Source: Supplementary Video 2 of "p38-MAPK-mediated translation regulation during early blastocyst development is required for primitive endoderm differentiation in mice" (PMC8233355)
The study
The authors culture preimplantation mouse embryos with or without a chemical inhibitor of p38-MAPK (SB220025, dissolved in DMSO) during blastocyst maturation, and examine blastocyst development and the formation of the inner cell mass lineages.

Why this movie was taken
It is the second set of 16 control embryos, given the solvent DMSO only, for comparison with inhibitor-treated embryos filmed the same way. F1 hybrid (C57Bl6 x CBA/W) embryos were placed at E3.5 in KSOM medium with amino acids, one per well of a 16-well dish, and cultured to E4.5 in a PrimoVision imaging system. The image is greyscale transmitted light with no fluorescent marker. Layout: 4 x 4 wells, rows numbered 1 to 4 at the left. One image every 10 min for about 24 h; the date and clock time are printed at the bottom right (12 Feb 2020, 12:21 PM to 13 Feb 2020, 12:11 PM). No scale bar is visible.

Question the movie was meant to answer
How do the size and appearance of untreated blastocysts change over a day in culture, and how much do individual embryos differ?

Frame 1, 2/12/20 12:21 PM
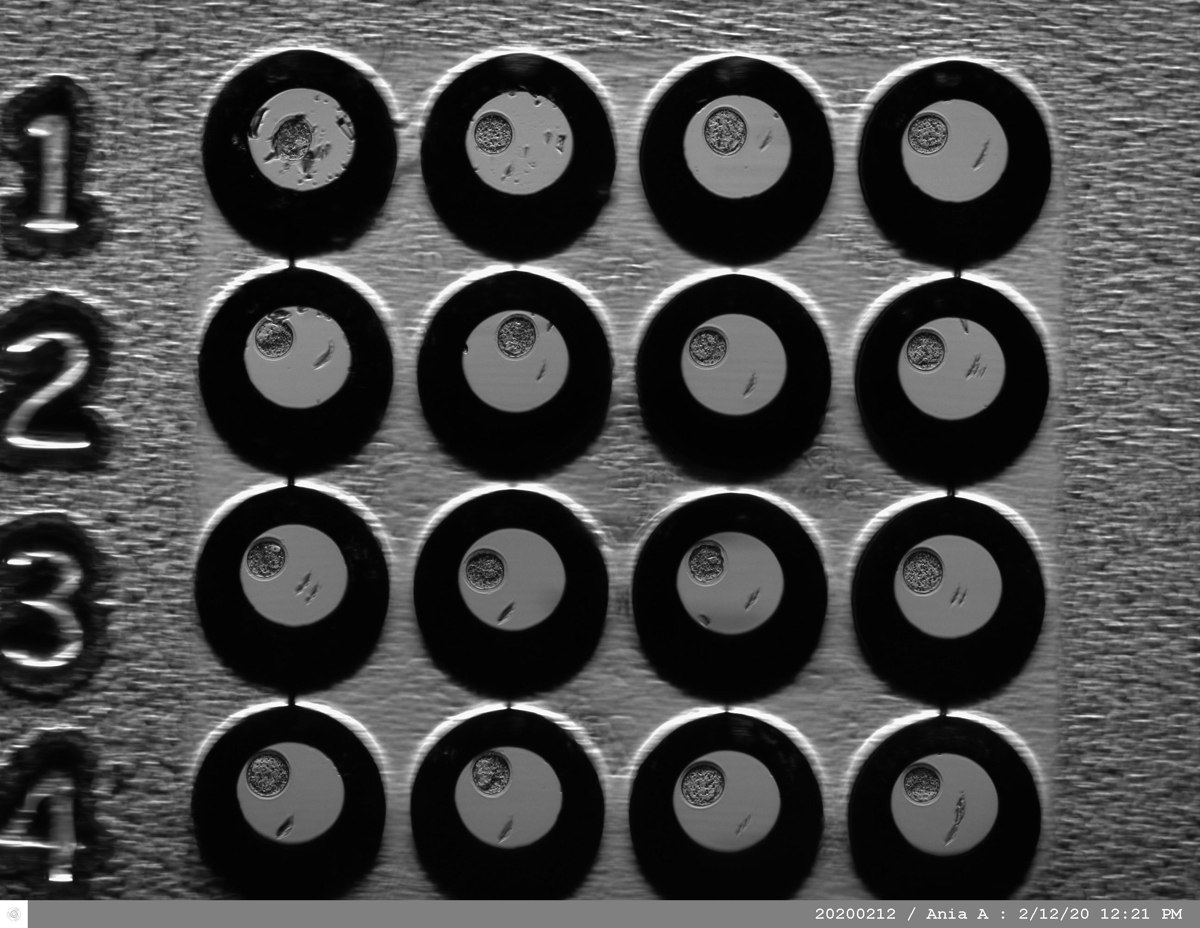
Each well holds one E3.5 mouse embryo inside its zona pellucida, the glycoprotein shell seen as a thin ring around a granular cell mass. At this stage the outer cells form the trophectoderm, an epithelium sealed by tight junctions. Known work shows that its Na+/K+-ATPase pumps sodium toward the inside and water follows, partly through aquaporins (PMC3617173), so a fluid-filled blastocoel grows and stretches the wall. The inner cell mass sits against one side and sorts into epiblast and primitive endoderm by about E4.5. Without a fate marker, this movie can report swelling, collapse and hatching, but not those lineages.

These DMSO embryos set the baseline for asking whether p38-MAPK activity supports blastocyst maturation. Size reflects the balance between fluid pumping, epithelial leakage, wall tension and zona resistance.

At the start the embryos are small and still enclosed, with no obvious hatching. They already differ by about a quarter in diameter: the third in row 1 and the first in row 4 are among the largest, the fourth in row 4 among the smallest. Most nearly fill their zonae, while the third in row 3 has an uneven outline and a clear gap, probably because it is less expanded or has temporarily collapsed. Coarse texture hides the cavity in most; a paler area in the second embryo of row 4 may be blastocoel. Debris obscures the first embryo in row 1.

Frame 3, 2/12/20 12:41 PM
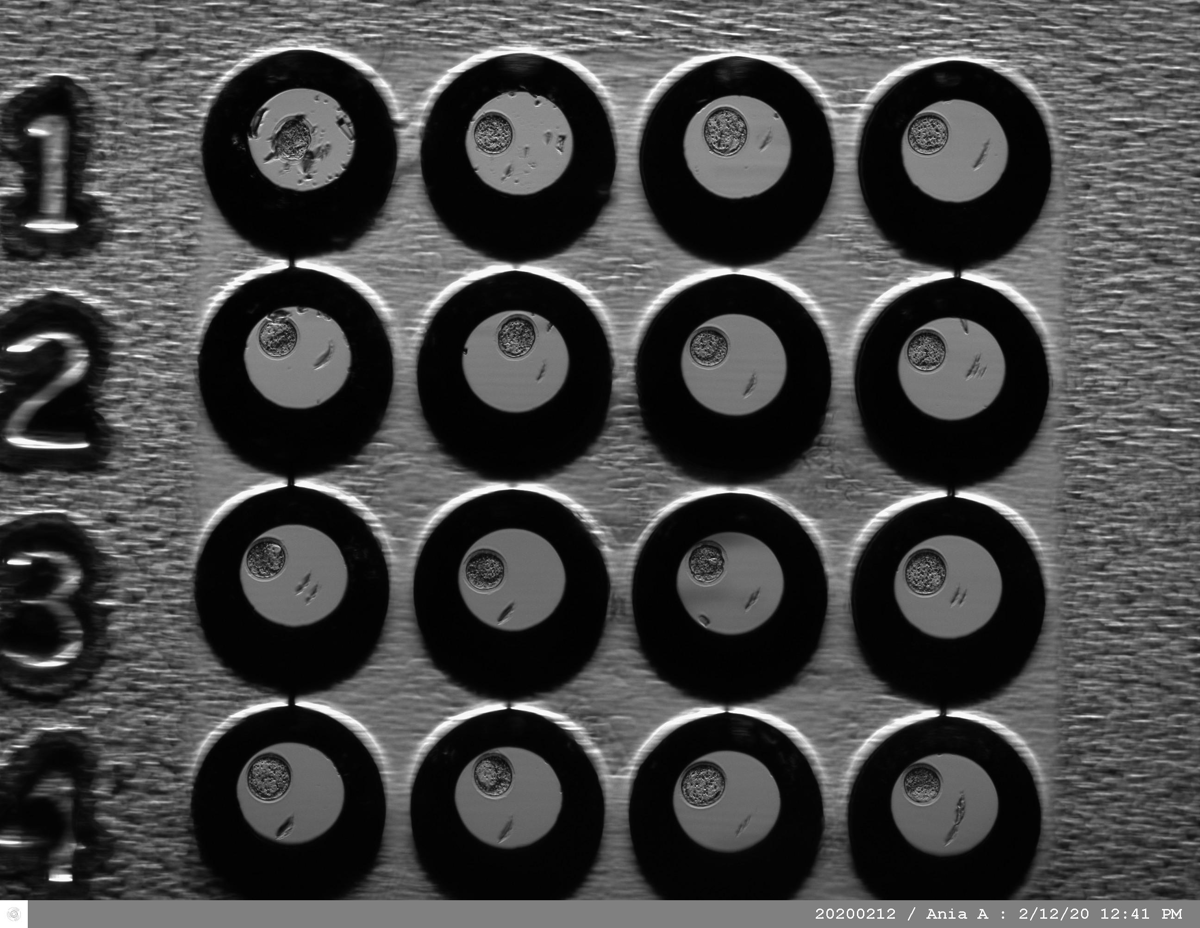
Over these 20 minutes the embryos hold their volume. None clearly swells, collapses or breaks through its zona, and the outer diameters of the zonae look unchanged. This fits what is known of blastocoel growth: net fluid gain across the trophectoderm is slow and builds up over hours, whereas a collapse, when the epithelium leaks or contracts, can show within minutes. At this resolution, a small gain in cavity fluid would go unnoticed.

The granular texture does shift inside some embryos, for example the second in row 4, and a few embryos, such as the first in row 2 and the fourth in row 3, move slightly with their zonae. The movement is probably passive settling or rolling, and rolling alone would alter the texture, so I would not read it as cell rearrangement. The third embryo in row 3 still leaves a gap inside its zona, so the starting differences between embryos persist.

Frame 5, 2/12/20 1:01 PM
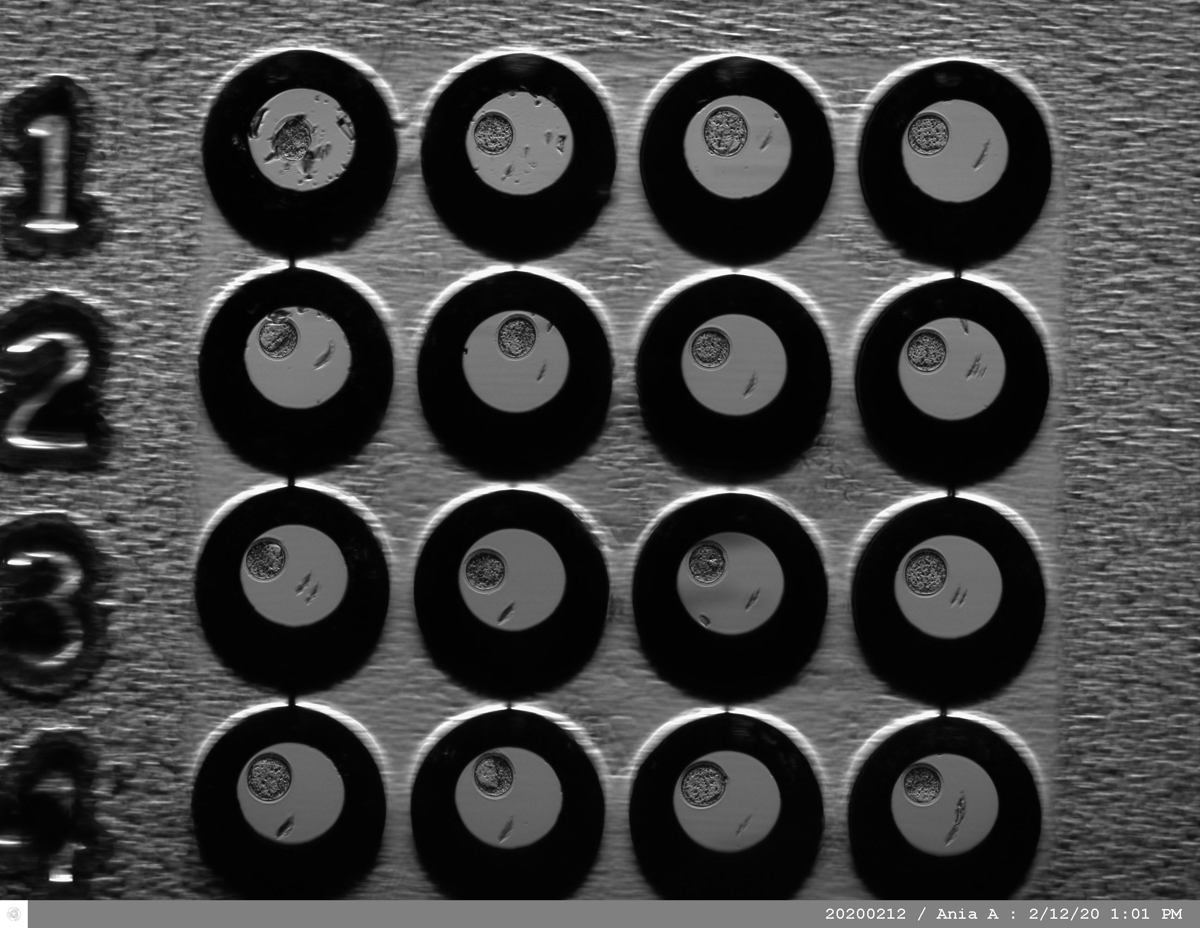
The third embryo in row 1 may be starting to open its zona: a tiny bump appears on the edge of its zona at 12:51 PM and is a little clearer at 1:01 PM. Trophectoderm squeezed into a weak point would look like this, as would a speck of debris, so persistence and growth will decide. The third embryo in row 4 shows a fainter dark nick at its edge that could be the same thing or an edge effect.

Otherwise the embryos hold their size over these 20 minutes, and none collapses. The trophectoderm is probably still pumping fluid inward, but any net gain is too small to measure here, and steady size alone cannot separate slow filling from pumping balanced by leakage.

The third embryo in row 3 still has not closed the gap inside its zona. If it had collapsed before filming, slow re-expansion is unsurprising, because refilling a cavity generally takes much longer than losing its fluid. It could equally have started cavitation later. The third embryo in row 1 remains among the largest, so the spread in size persists.

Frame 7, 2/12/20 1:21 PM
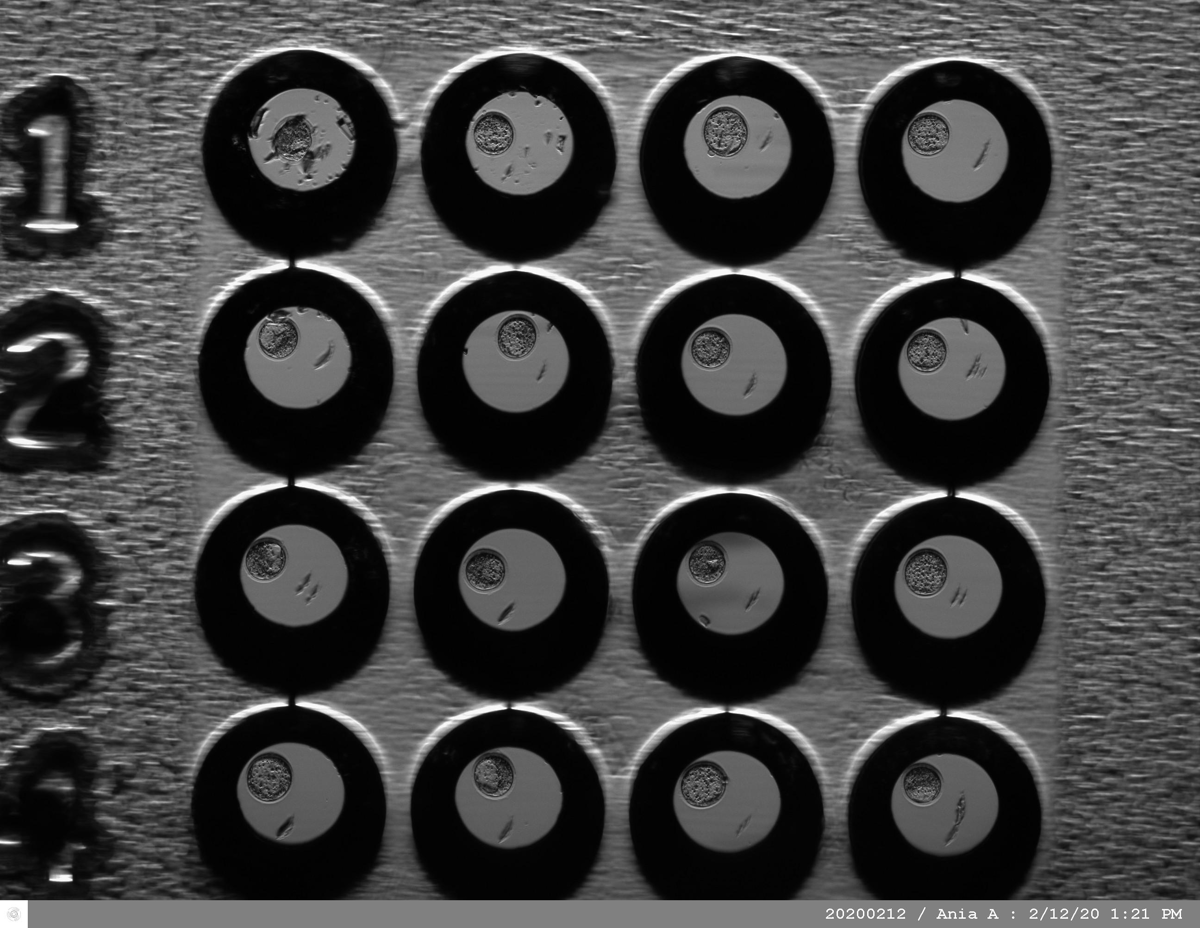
The third embryo in row 1 probably begins to herniate: the bump at the edge of its zona grows over these 20 minutes into a distinct rounded projection in the same place. Trophectoderm pushing through a weak point or opening would grow in this way, and passing debris would not, although an extruded cell remains possible. The embryo stays among the largest and keeps its outline, so it has not paid for the opening with its blastocoel fluid.

Most embryos swell slightly. An hour into culture their outlines are about 5% wider than at the start, as expected if the trophectoderm pumps in fluid a little faster than it leaks; part of this early gain could come from the image settling. None collapses.

The third embryo in row 3 keeps a gap inside its zona, but a small pale wedge among its cells becomes clearer. It is probably the beginning, or the remainder, of a blastocoel. The third embryo in row 4 still has its faint edge bump.

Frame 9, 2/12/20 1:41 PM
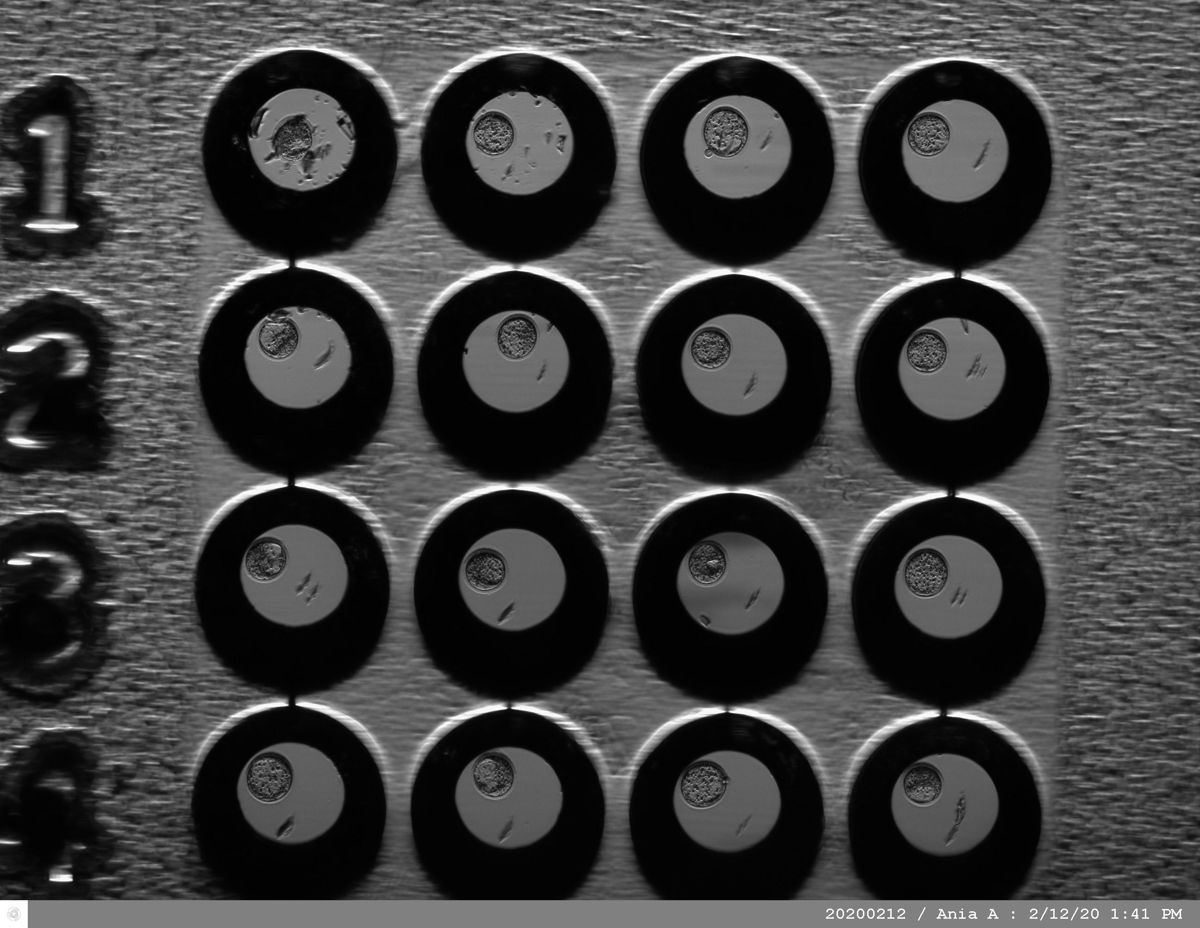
The third embryo in row 1 probably continues to herniate through its zona: the projection is still attached at the same edge and now stands out as a clearer rounded bleb. Persistence and growth make loose debris less likely. Trophectoderm squeezed through a narrow opening by cavity pressure would look like this, though an extruded cell or fragment remains possible. The embryo stays large, so the opening has not visibly cost it its blastocoel fluid.

The other embryos are filling slowly. The typical outline is now about 7% wider than at the start, and even the small fourth embryo in row 4 has widened, from within a zona it nearly fills. Slow net pumping across a sealed trophectoderm fits this steady change better than rolling, which would alter texture without enlarging the outline.

The third embryo in row 3 keeps its gap, but the pale wedge among its cells broadens, which suggests that its cavity is growing. Texture shifts in the first embryo of row 3 and the second of row 4 are too slight to assign to cell movement.

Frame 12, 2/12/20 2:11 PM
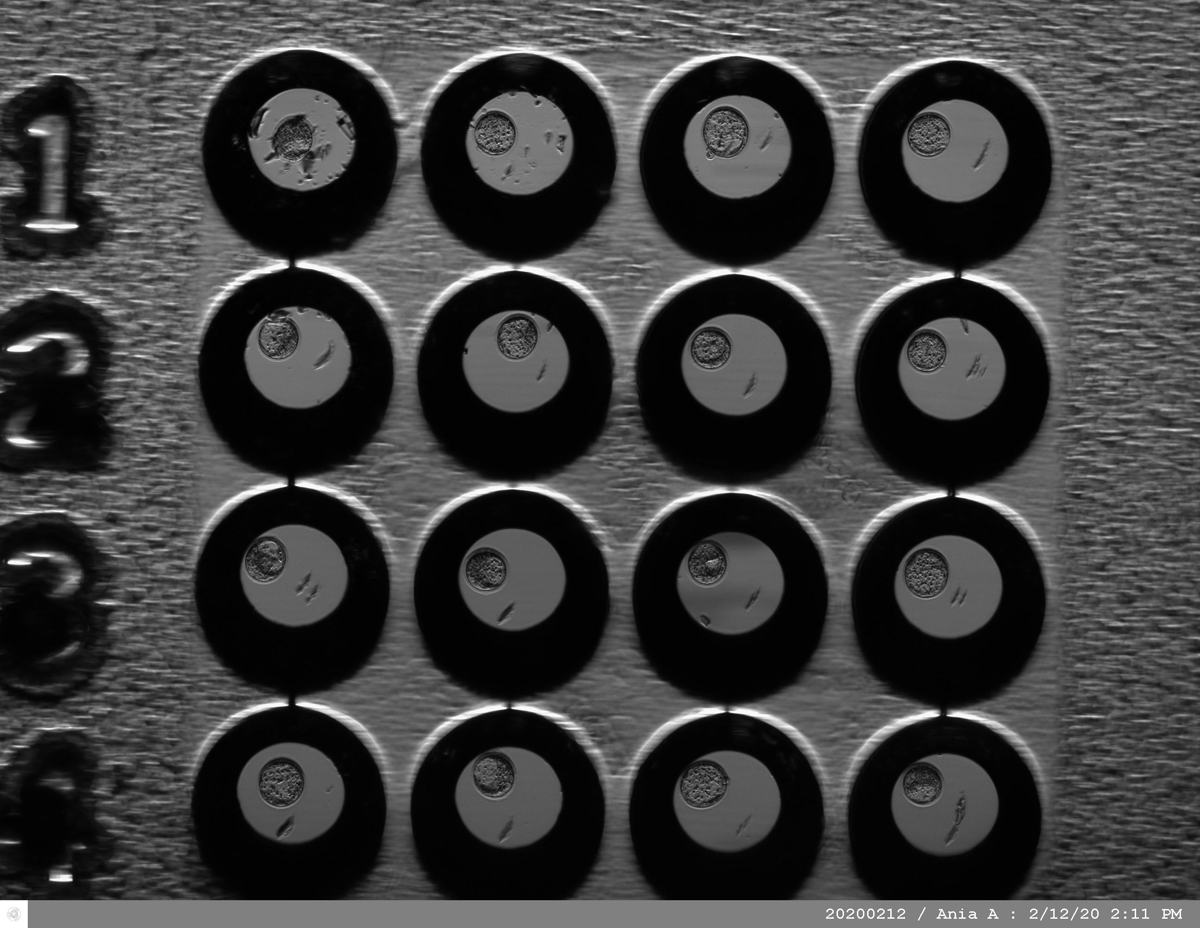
The trophectoderm keeps adding fluid in most embryos, so their outlines widen slightly over these 30 minutes, and no embryo collapses or escapes its zona. In the third embryo of row 3 the pale area among the cells becomes larger while the gap beneath its zona persists, so its cavity is probably filling from a late start.

The third embryo in row 1 keeps its bleb, which stays attached and is at least as large as before, so herniation has probably not reversed. Very small tags also appear at the zona edges of the fourth embryos in rows 1 and 2 and of the second in row 1. They could be first cell processes pushed through fine openings, but they are too small to tell from particles.

The first embryo in row 4 drifts away from the wall of its well. Preimplantation embryos have no means of swimming, and a small particle in the same well also shifts, so local flow in the medium probably carries it. In the first embryo of row 3, a smoother, paler area persists among the granular cells and may be blastocoel.

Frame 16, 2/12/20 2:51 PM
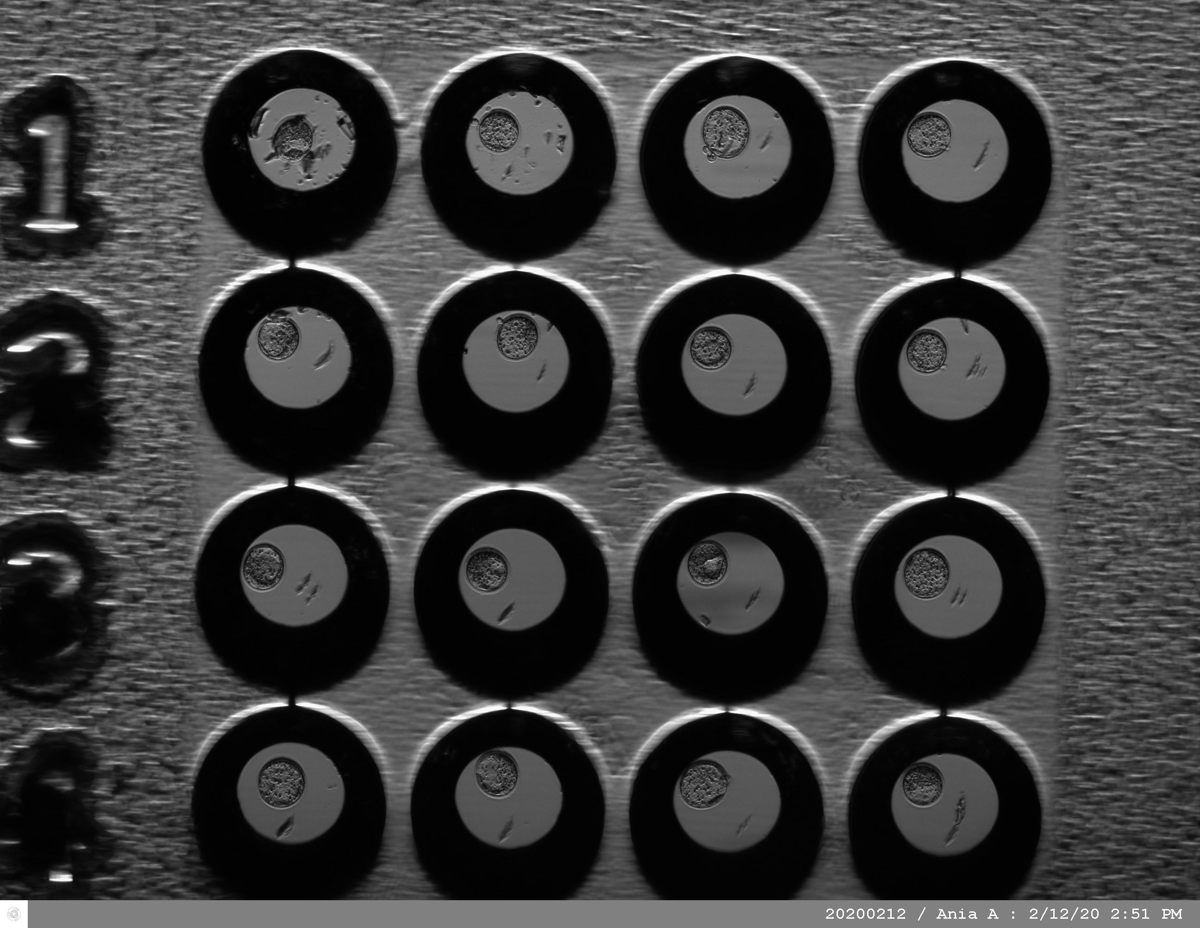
Swelling and early herniation advance together. Most embryos widen further, reaching an outline about 10% wider than at the start, which is a volume gain of roughly a third if they are spheres. Net fluid pumping by the trophectoderm is the likely cause; the zonae stretch with the embryos instead of standing away from them, and none shows a clear collapse.

The third embryo in row 1 probably pushes more trophectoderm out: its bleb grows and becomes two-lobed by 2:51 PM while the embryo still fills its zona. The second embryo in row 2 gains a small rounded bud at 2:31 PM that persists. The tags on the fourth embryos of rows 1 and 2 also persist. Several such structures arising in separate wells make chance debris less likely.

In the third embryo of row 3, the pale area keeps enlarging, so its cavity is probably filling although the embryo remains small. The first embryo of row 3 shifts along its well wall at 2:51 PM and its pale area becomes less distinct. It has probably rolled, so the loss of that area need not mean its cavity emptied. None has escaped after two and a half hours.

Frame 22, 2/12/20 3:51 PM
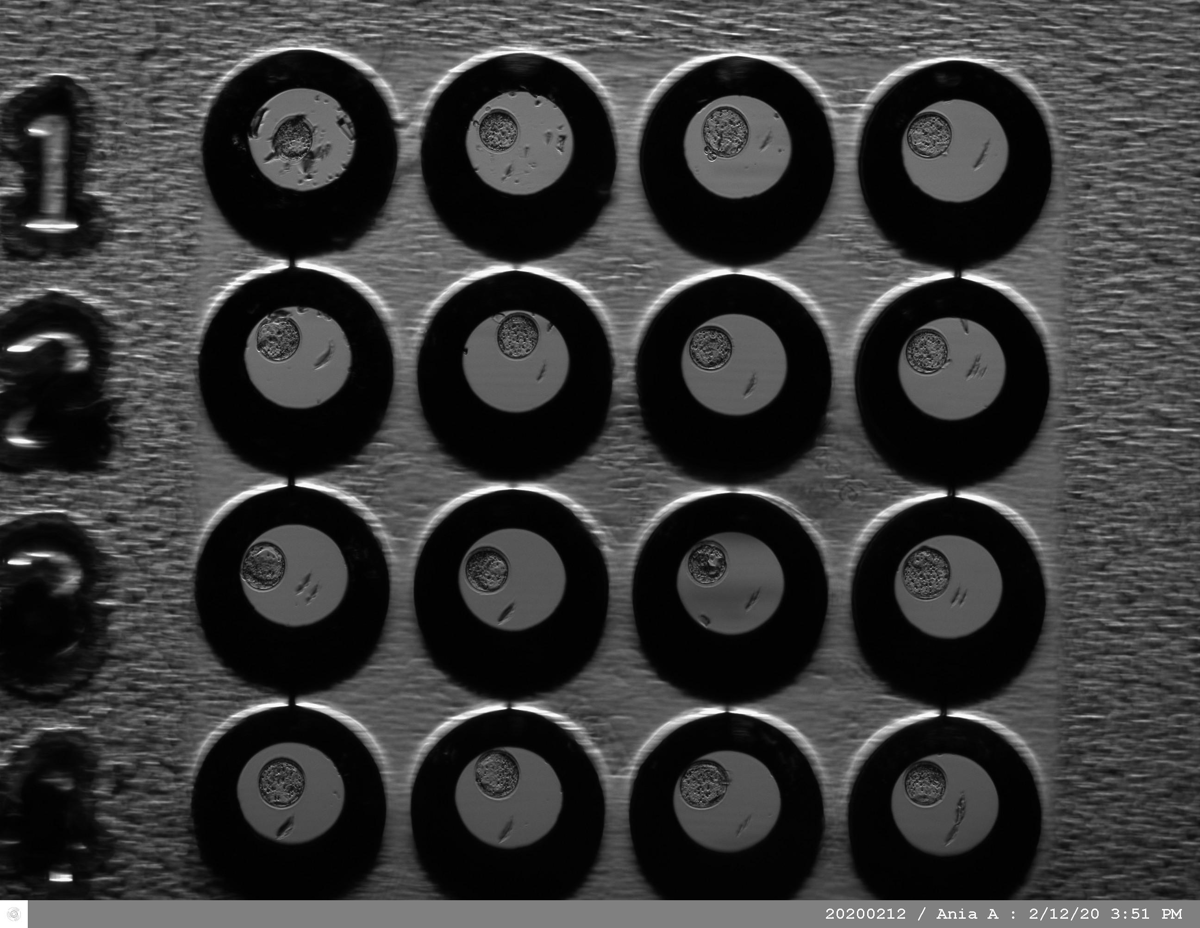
Blastocoel fluid is now lost suddenly in some embryos while others keep filling. The second embryo in row 1 narrows by nearly a tenth at 3:01 PM and a gap opens beneath its zona. The third embryo in row 3 enlarges its pale cavity until 3:41 PM, then within ten minutes its cell mass draws in and the cavity becomes small. A drop this fast fits a leak between trophectoderm cells or a contraction of the wall, and rolling alone would not shrink the outline. In other mouse blastocysts such collapses are well known (PMC5383253).

The protrusions change just as quickly. The two-lobed bleb on the third embryo in row 1 is largest at 3:01 PM, shrinks by 3:11 PM and stays smaller, while the embryo still fills its zona, so the bleb probably lost fluid on its own or was drawn back. The third embryo in row 4 extends a thin spike at 3:21 PM that has gone ten minutes later, leaving a stub. The bud on the second embryo of row 2 grows slowly.

The fourth embryo in row 3 widens steadily. None has escaped its zona.

